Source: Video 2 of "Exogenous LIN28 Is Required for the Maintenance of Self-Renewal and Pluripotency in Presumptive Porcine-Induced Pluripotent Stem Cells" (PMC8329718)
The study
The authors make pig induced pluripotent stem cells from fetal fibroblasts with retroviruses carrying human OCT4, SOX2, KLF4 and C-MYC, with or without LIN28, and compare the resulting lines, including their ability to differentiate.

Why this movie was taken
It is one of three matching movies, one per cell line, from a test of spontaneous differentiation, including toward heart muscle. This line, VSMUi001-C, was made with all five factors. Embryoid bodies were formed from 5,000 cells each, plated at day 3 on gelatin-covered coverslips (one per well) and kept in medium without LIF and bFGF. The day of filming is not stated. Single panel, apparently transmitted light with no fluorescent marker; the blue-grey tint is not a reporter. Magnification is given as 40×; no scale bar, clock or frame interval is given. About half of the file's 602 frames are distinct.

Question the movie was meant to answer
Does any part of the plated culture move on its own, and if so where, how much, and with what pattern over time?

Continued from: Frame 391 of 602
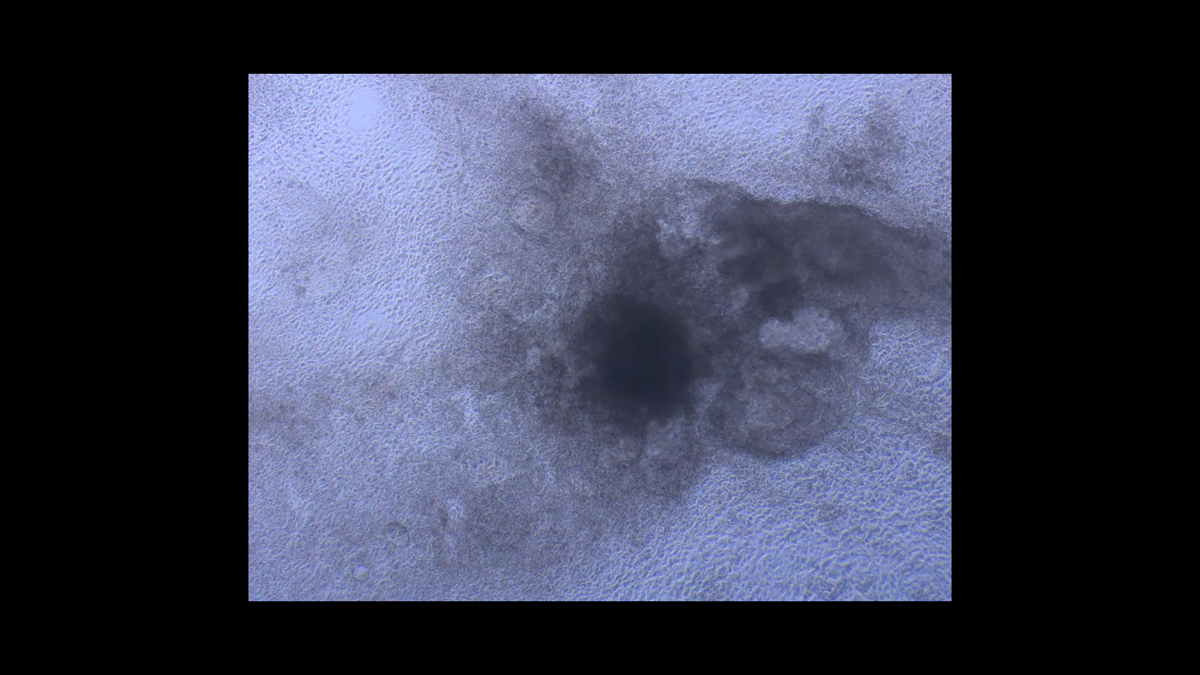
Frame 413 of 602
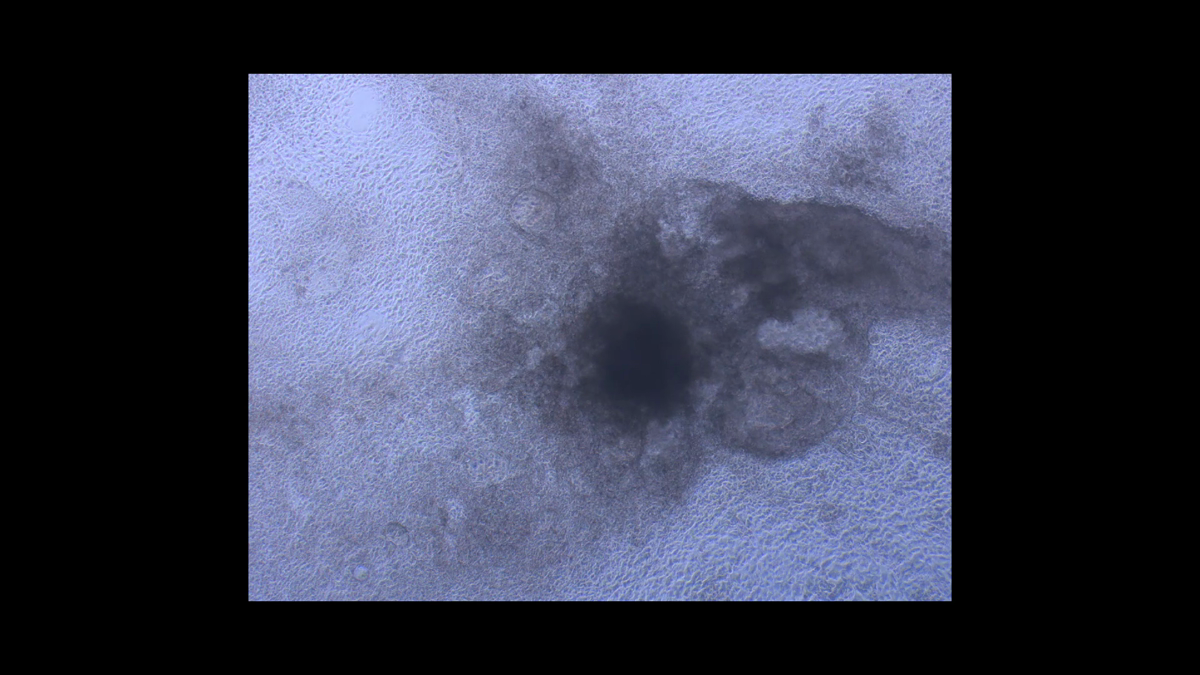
The patch in the arm relaxes and the core then beats. The patch loosens in steps and is almost at rest by frame 403. In that same image the large pale area's near edge has already begun to move toward the core. By 409 the contraction involves the whole rim: the tissue between core and arm is drawn down, the fold is pulled up and the far side moves in, and all remain so through 413.

The pale side leads for the third time, which makes a preferred starting point in that flank of the core more likely than chance. The core's interval is 66 frames. The patch is now pulled slightly toward the core instead of shortening, showing that the same tissue can be active in one beat and passive in another's.

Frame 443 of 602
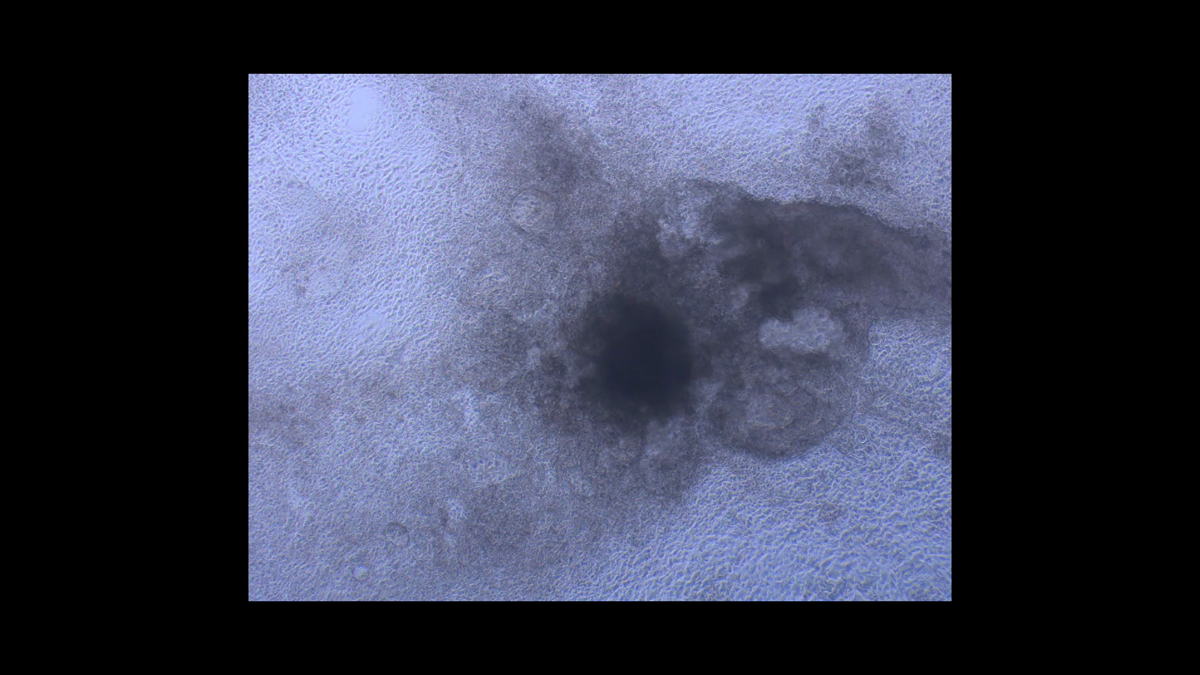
The core relaxes early in this interval and the outgrowth then rests. By frame 415 most of the inward shift has gone: the large pale area's near edge moves away from the core, the fold drops back and the tissue between core and arm rises again. A small remainder fades soon after 421. From then through 443 the core, fold, patch and sheet hold still.

The recoil is as quick as in earlier beats, with a slower tail, as elastic layers would show once the muscle's calcium is pumped away and its cross-bridges let go. The patch does not fire, as expected so soon after its own beat at 391. No new contraction has begun by 443.

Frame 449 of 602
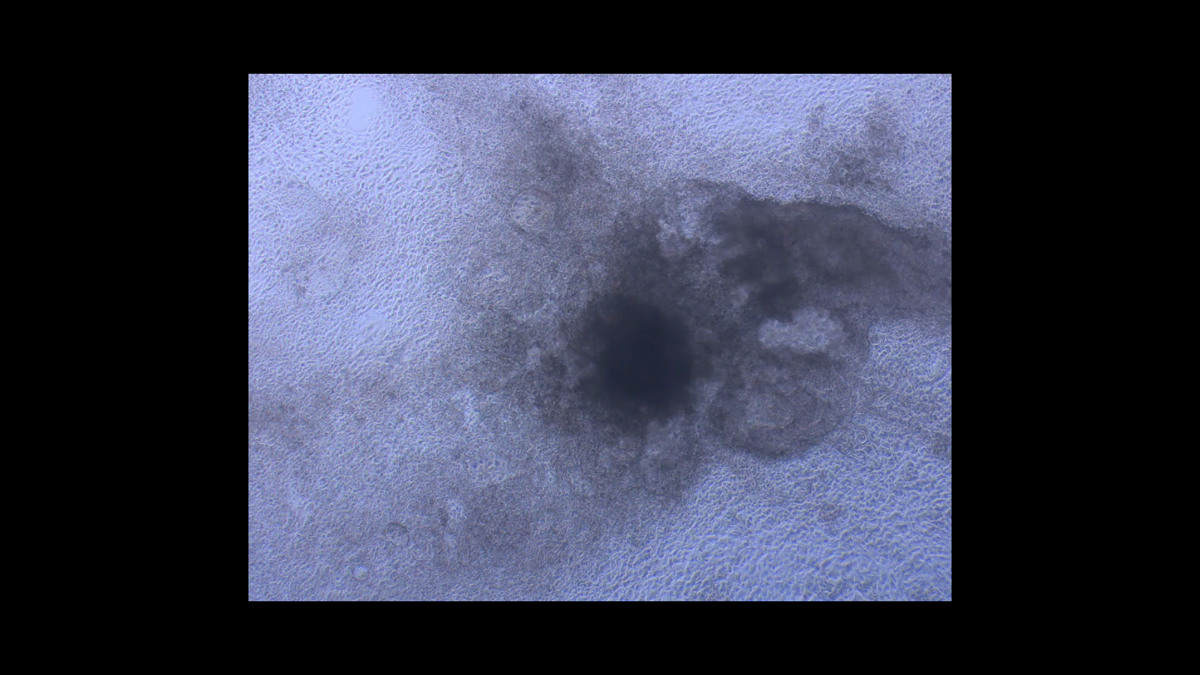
The core begins another beat. At about frame 445 the large pale area's near edge moves toward the core, roughly half as far as in a full contraction, and the lobe and the thick tissue beyond follow slightly. The fold, the tissue between core and arm, the core's far side and the patch have not moved by 449.

The beat again starts in the flank facing the pale area, probably near the core's pacemaking cells, with the rest not yet activated or not yet strong enough to pull its neighbours. It comes early: only 42 frames after the last onset at 403, when earlier intervals were 66 to 72. A premature discharge, a second focus within the core or ordinary beat-to-beat variation could explain it; variable intervals are also reported in human stem-cell-derived cardiomyocytes (PMC6773847).

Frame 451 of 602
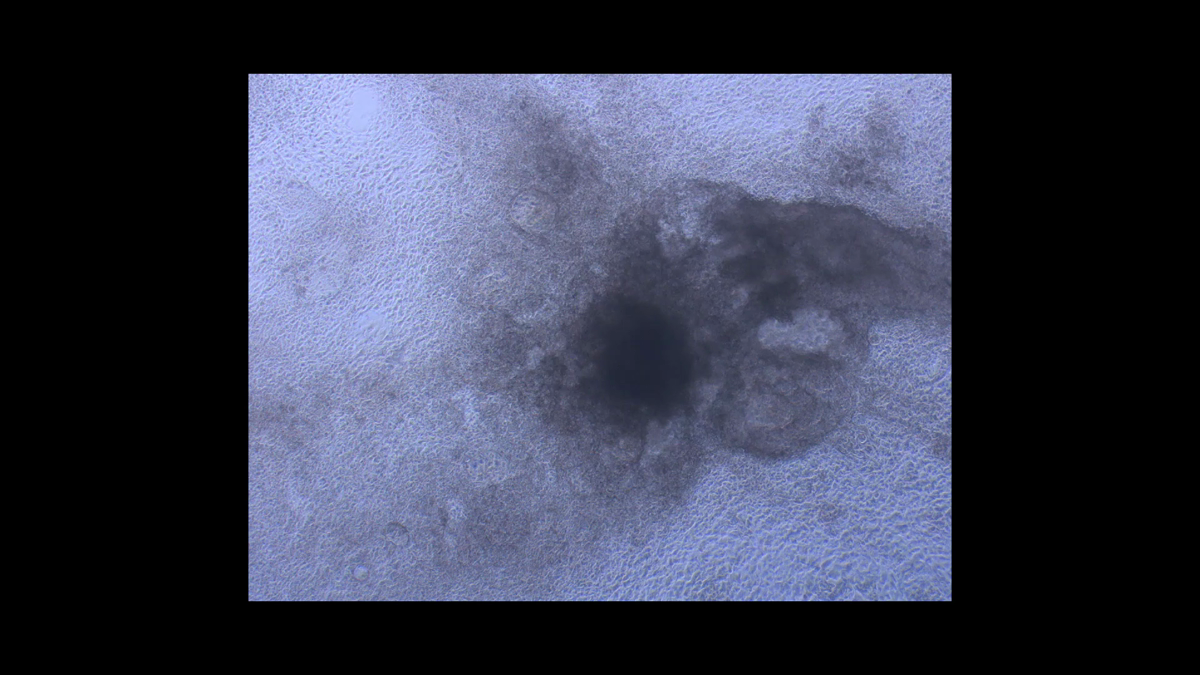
The contraction now spreads to the whole core. Between these two frames the tissue between core and arm is drawn sharply down onto the core, the fold beneath is pulled up, the far side moves in and the large pale area's edge advances further. The small cyst and the patch are carried a little toward the core, while the cobblestone sheet stays anchored.

The picture sharpens everywhere at the same moment, but that cannot explain tissue on opposite sides of the core moving in opposite directions. The sequence from the pale flank to the entire rim fits an impulse conducted through connected muscle cells. The pull is as strong as in earlier beats despite the short interval, so the cells had recovered enough calcium to contract fully.

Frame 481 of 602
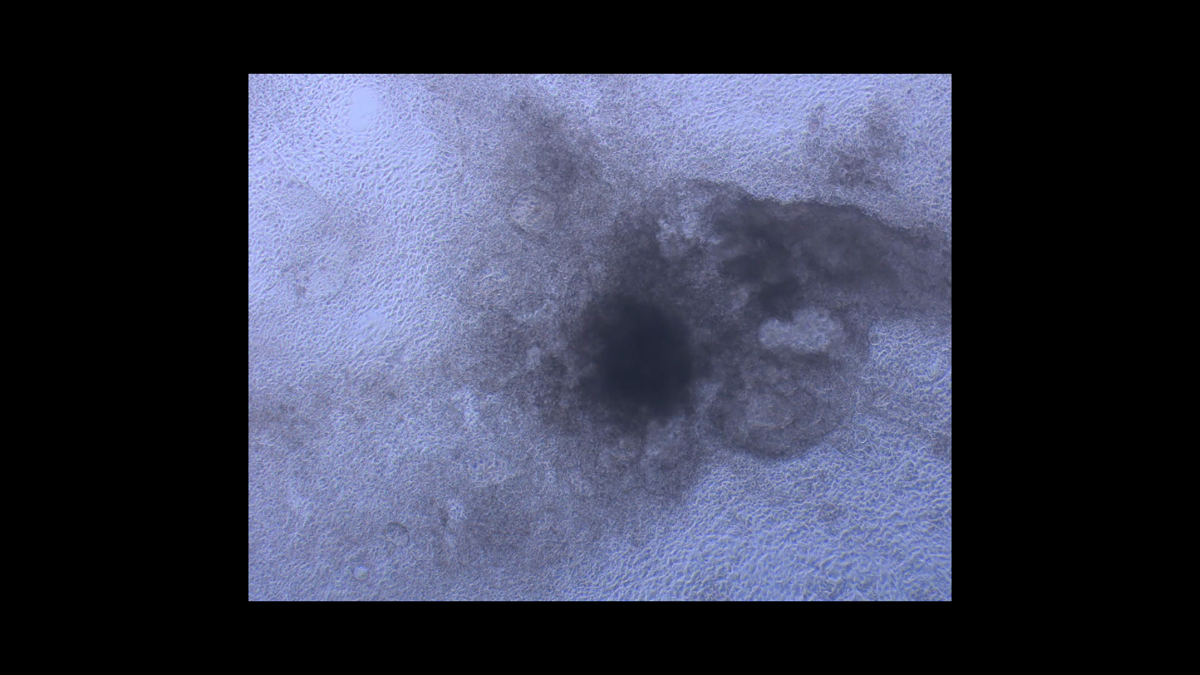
The core relaxes and the outgrowth rests. Tissue round the core stays drawn in through about frame 456 and springs most of the way back at 457: the large pale area's edge moves away, the fold drops and the tissue between core and arm rises. A slight remainder persists to about 470, and then the core, fold and patch lie still through 481.

The patch in the arm has not fired since 391, so its present rest is at least as long as any before. It was not triggered by the core's early beat, even though that beat stretched the tissue joining them. This again suggests that the two groups share pull but not impulse.

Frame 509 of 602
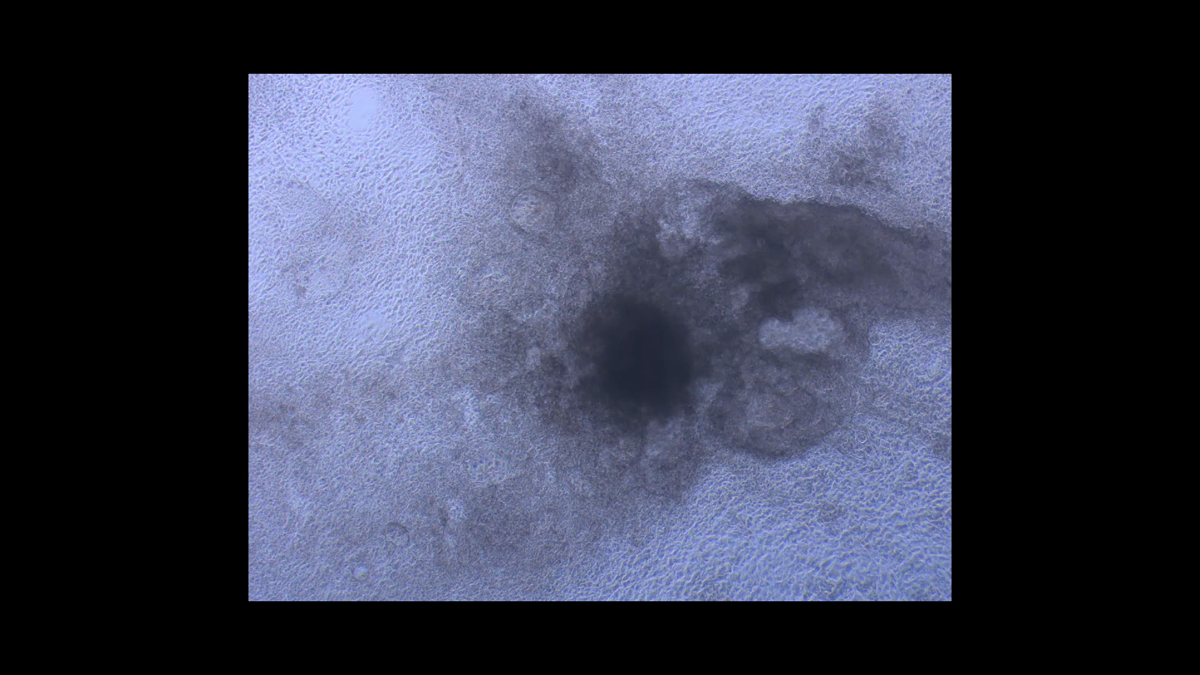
The patch in the arm beats alone. By about frame 487 it darkens and shortens, the layers on either side close in and the tissue between patch and core is pulled toward it. It is half relaxed at 493 and back at rest by 499. The core, fold, rounded lobe and large pale area stay still throughout, as does the cobblestone sheet, and nothing moves again before 509.

A full shortening and recoil with the core relaxed is clear evidence that the patch contains its own contractile and pacemaking cells. The interval is 96 frames, slightly longer than the earlier 84 to 90, so its pace may be slowing, or varying from beat to beat. The effect stays near the patch and its side of the core, as expected of a smaller muscle.

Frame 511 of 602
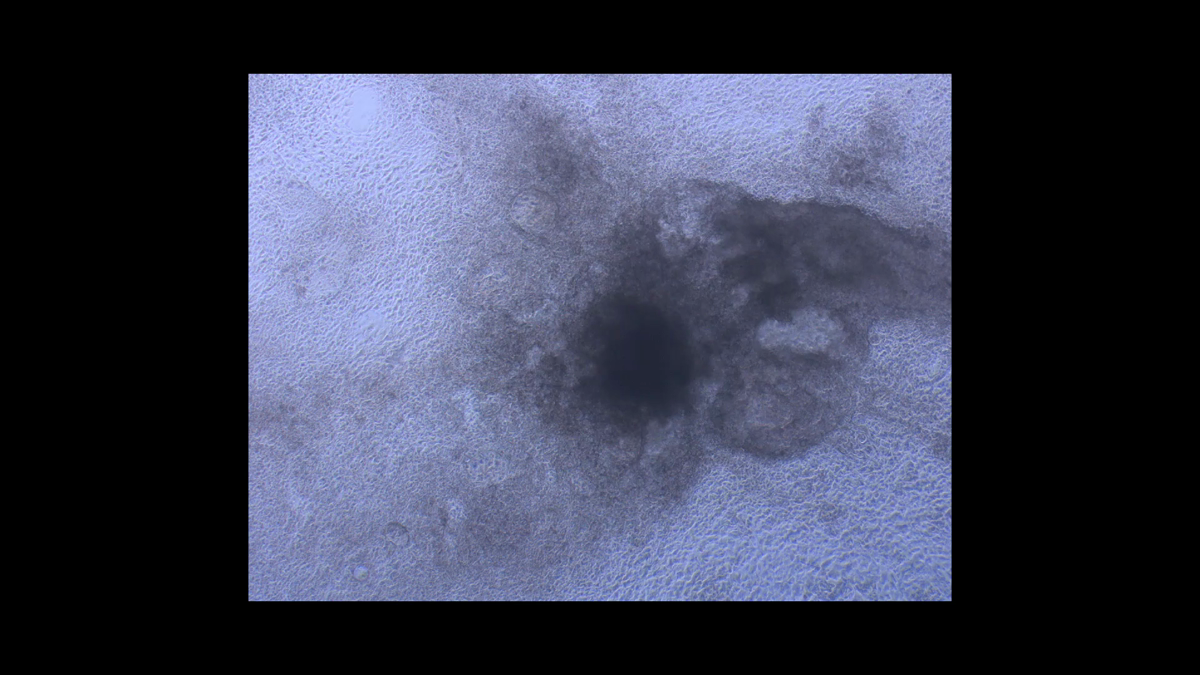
The core contracts. Over these two frames the large pale area's near edge and the rounded lobe move clearly toward it, the tissue between core and arm is drawn down, the fold is pulled up and the far side moves in. The small cyst and the arm are tugged slightly the same way, but the patch does not shorten. The cobblestone sheet keeps its place.

This beat comes 66 frames after the last onset, so the core has returned to its usual interval after the early beat. The pull is again inward from every side, which identifies the phase as shortening. The patch, which fired by itself 24 frames earlier, is now passive.

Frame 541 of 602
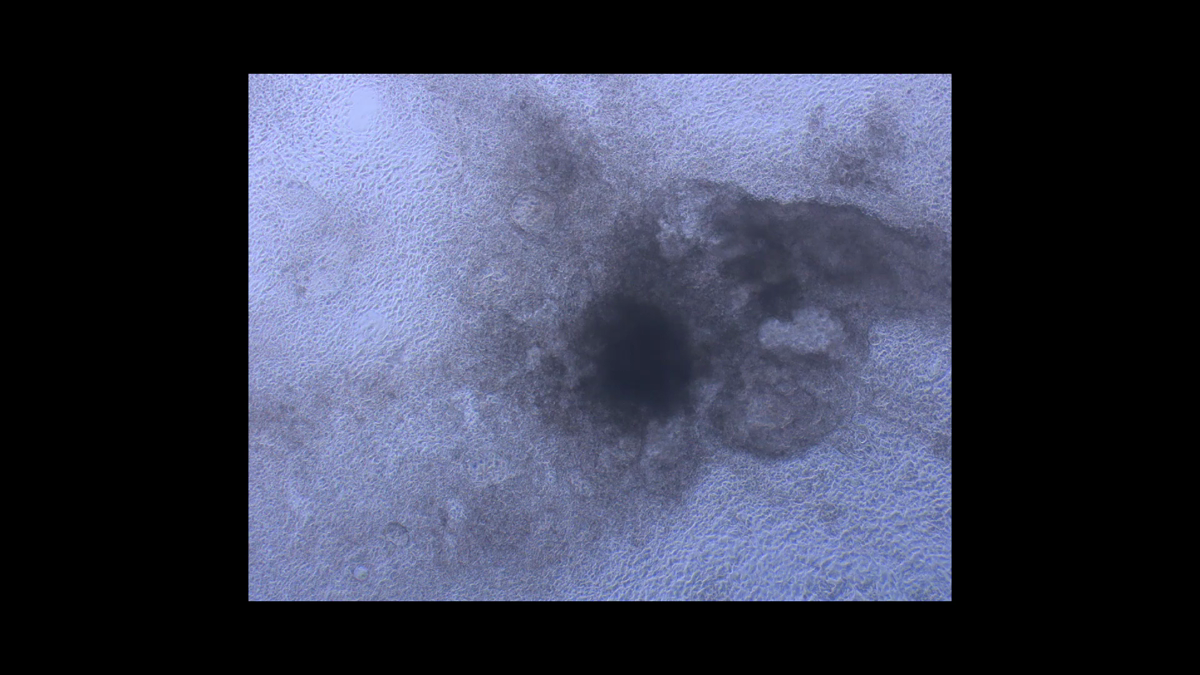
The core relaxes in two stages and the outgrowth then rests. Tissue around the core stays fully drawn in until about frame 516, is half released from 517 to 522, and has largely recoiled by 523, with a small remainder at the large pale area fading by about 541. The rounded lobe regains its resting outline and the fold drops back early on, while the patch in the arm stays quiet.

The contraction and its recovery thus occupy about 12 frames, as in several earlier beats, followed by a longer rest. Relaxation in muscle depends on calcium being pumped back into its stores, and the layers then return by their own elasticity. Nothing in the rest of the interval points to a sustained contraction.

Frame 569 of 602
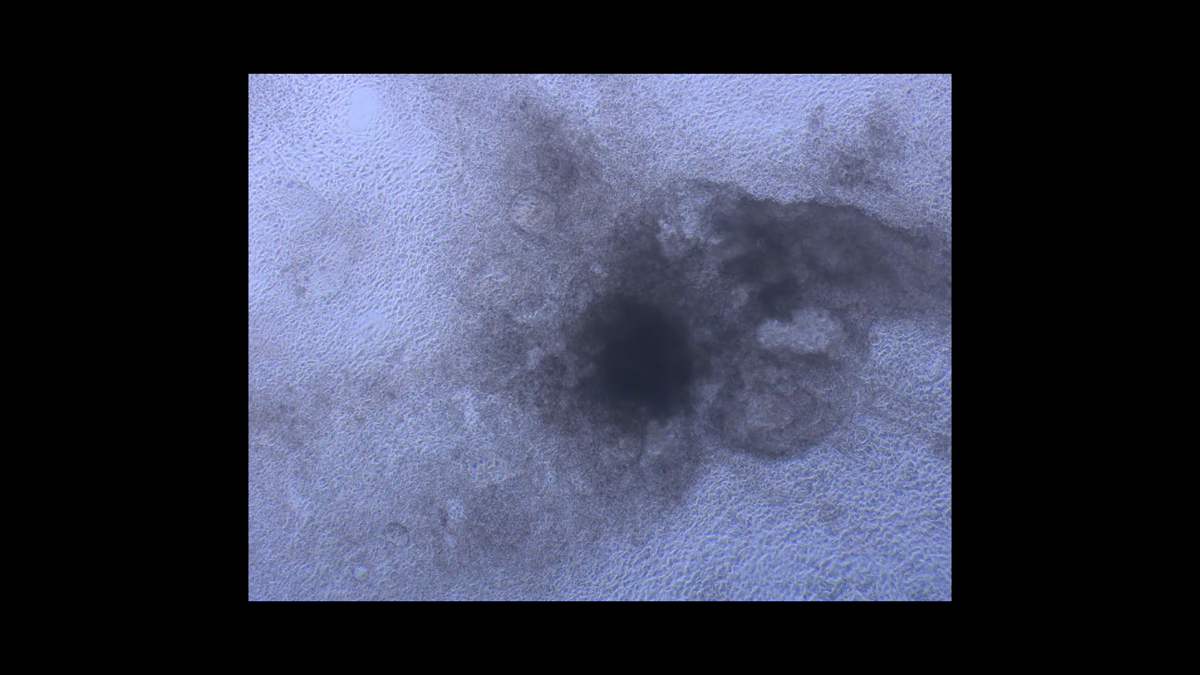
The patch and then the core beat within this interval. At about frame 553 the patch in the arm shortens and darkens, pulling the connecting tissue toward it. By 559 it is half relaxed, and the large pale area's near edge has begun to move toward the core. At 565 the whole core rim is drawn in, the connecting tissue reverses direction and moves toward the core, and this posture holds through 569.

Both intervals are short, about 66 frames for the patch and 48 for the core, so neither rhythm is strictly regular. The patch leads the core by only 6 frames to the core's first movement, as near frame 127, but elsewhere the order and delay differ, so chance overlap of two rhythms explains this better than a fixed link. The pale side leads the core's contraction once more.

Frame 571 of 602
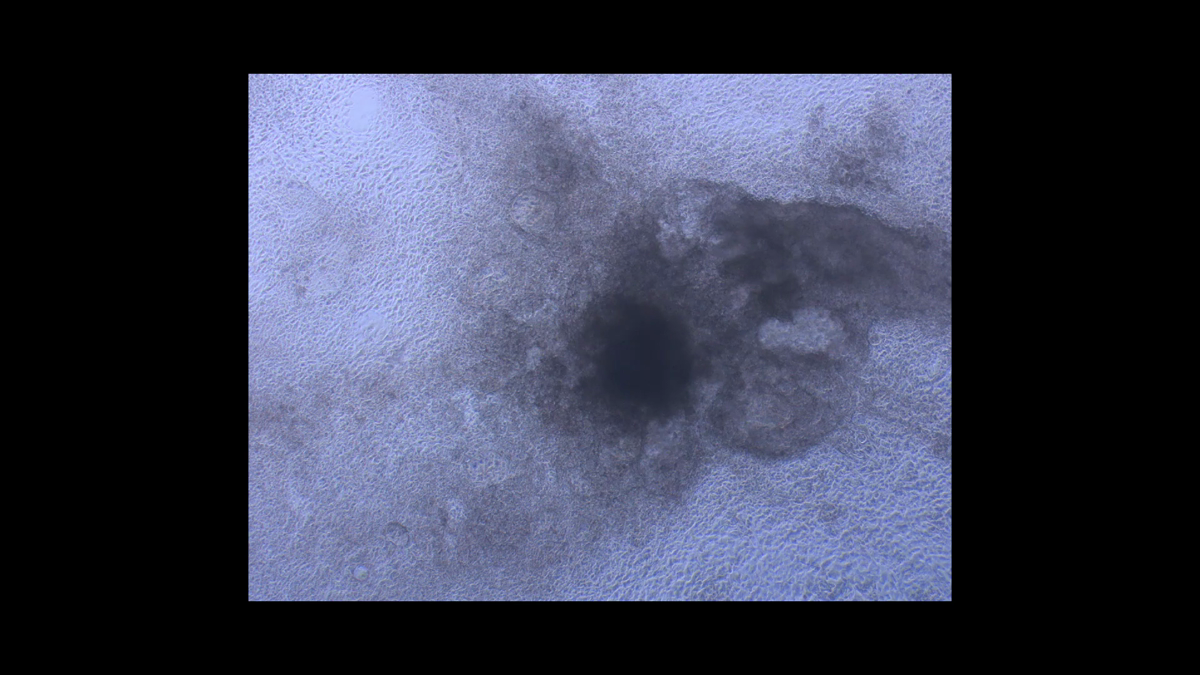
The core relaxes. Between these two frames the tissue that was drawn in springs most of the way back: the large pale area's near edge moves away from the core, the fold drops, the tissue between core and arm rises and the far side moves out. The small cyst and the patch in the arm return with them. The cobblestone sheet stays anchored.

The patch's change here is mostly recoil from being carried toward the core, since its own contraction had already passed its peak. The outward step is therefore relaxation and not a second pull. Most of the recoil fits between two successive images, as quick as in earlier beats.

